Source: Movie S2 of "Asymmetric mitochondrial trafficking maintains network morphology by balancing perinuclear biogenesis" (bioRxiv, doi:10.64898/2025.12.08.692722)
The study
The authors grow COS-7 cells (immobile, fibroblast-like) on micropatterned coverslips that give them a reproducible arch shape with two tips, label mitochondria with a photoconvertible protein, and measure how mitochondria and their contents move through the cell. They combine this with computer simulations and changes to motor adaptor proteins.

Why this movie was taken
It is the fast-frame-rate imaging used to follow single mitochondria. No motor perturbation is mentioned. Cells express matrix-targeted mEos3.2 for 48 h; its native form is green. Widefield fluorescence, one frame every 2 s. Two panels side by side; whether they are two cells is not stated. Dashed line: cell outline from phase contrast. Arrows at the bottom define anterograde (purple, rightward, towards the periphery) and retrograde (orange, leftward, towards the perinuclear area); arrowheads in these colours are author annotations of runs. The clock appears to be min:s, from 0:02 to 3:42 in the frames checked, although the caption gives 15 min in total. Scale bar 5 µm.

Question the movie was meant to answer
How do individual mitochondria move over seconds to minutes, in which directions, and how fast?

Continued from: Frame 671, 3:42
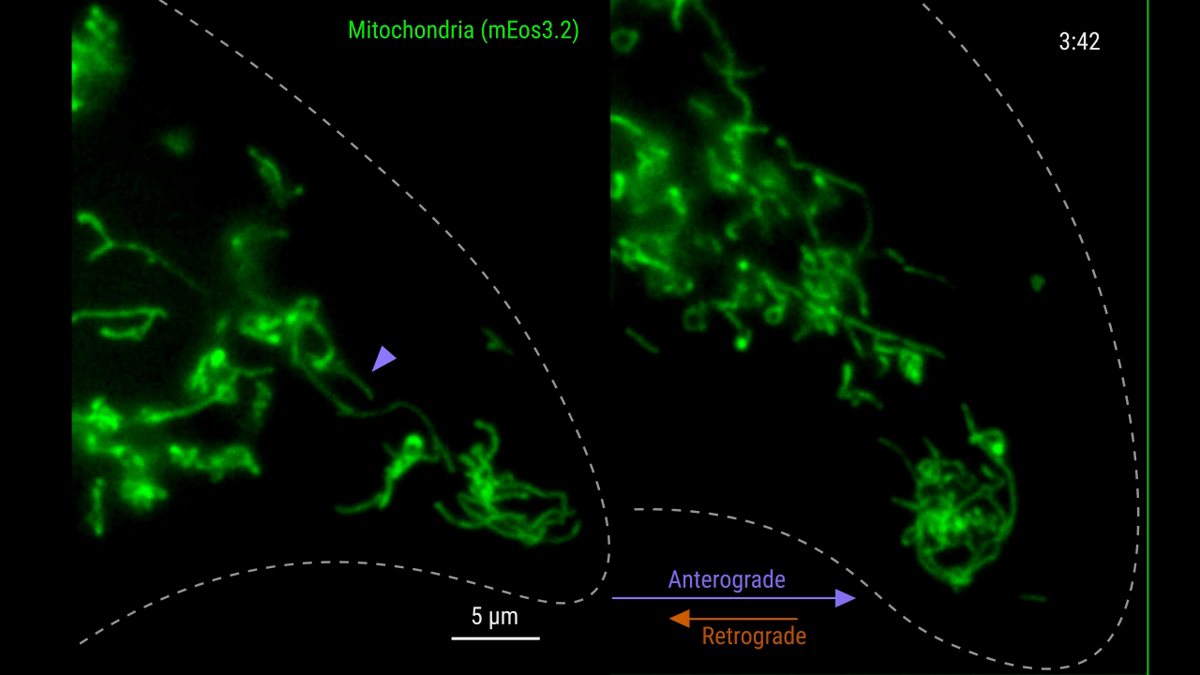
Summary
These COS-7 mitochondria behave as a network that is continually pulled apart and rejoined. Kinesin and dynein, inferred from direction, probably act on them along unlabelled microtubules, while tethers or other motors hold other parts. Early on, most mitochondria stretched in place (0:06). A long tubule then freed its rear and ran outward as one unit (0:08–0:16), was steered past the first panel's hub, and ended beside the tip tangle, linked to it from 0:38 to about 1:20. In the second panel, a dumbbell ran inward (0:26–0:30). Pulling drew branches out of clusters and freed them (0:48–1:08), and bridges between networks formed and usually broke (0:34–0:42, 1:02–1:56). The first hub then broke up, and its pieces appeared to go to both perinuclear and tip networks (1:58–2:24). Small mitochondria later ran out and back (2:20–2:58), one cargo was drawn out as a tail and cut off (3:12–3:14), and a new thin bridge reached toward the tip by 3:42. Both tips kept dense tangles throughout, although many pieces left and arrived. Fission and fusion probably contributed, but widefield overlap can mimic either.

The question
The movie answers this well for individual runs. Single mitochondria move both outward (0:08–0:16, 2:20–2:24, 3:14–3:18) and inward (0:26–0:30, 2:12–2:18, 2:52–2:54), and some turn across the axis (0:30–0:38) or reverse. Movement is episodic: runs of about 3–13 µm alternate with pauses, stretching and recoil, and many mitochondria make little net progress. The clock times used here run fourfold slow: about four images share each 2 s step, and the roughly 447 images span 15 min only at 2 s each. On that basis the long tubule averages about 0.4 µm/s with bursts to 0.7 µm/s. A tiny mitochondrion covers 6 µm outward in 10 s, and a thin rod 9 µm inward in 24 s, both with bursts of 1.3–1.4 µm/s. These bursts suit microtubule motors; pauses pull the averages down to 0.2–0.6 µm/s, and one tiny mitochondrion creeps at only 0.1 µm/s. The authors mark more outward than inward runs (12 against 5), but chosen examples and lost identities prevent a fair estimate of directional bias.

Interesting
1. Mitochondria often stretch from one held end, then recoil, break or travel (0:06–0:12, 0:58–1:08), and at 3:12–3:14 a thin tail is pulled from a compact body and released within seconds. Force against an anchor may decide between transport and fission; in other COS-7 work about a fifth of pulled tubules divided and the rest retracted (PMC10998583). I am confident of the stretching, less so of the cause here. Labelling microtubules, ER and Drp1, then inhibiting Drp1, could test this.

2. Most contacts between networks fail within about 10–80 s, but the rod pair joined by 3:22 moves together for the remaining minute and more. Brief contacts might still exchange matrix, as in fusion followed by fission described in HeLa cells and fibroblasts (PMC3359327), or might be mere overlap. I am unsure which. Photoconverting one partner before contact, with and without mitofusins, would show whether contents transfer.

3. Tip tangles persist and bend into loops despite pieces coming and going, while small mitochondria near the convex edge often reorient without travelling (2:52–3:14). In the paper's companion movie, mitochondria photoconverted at a tip also stay mostly near it for about an hour. Local tethering or curved, sparse tracks could explain both. I am moderately sure of the pattern, and the mechanism is a guess. Imaging tracks, perturbing Myo19 or actin, and comparing mobility by size and position would test it.

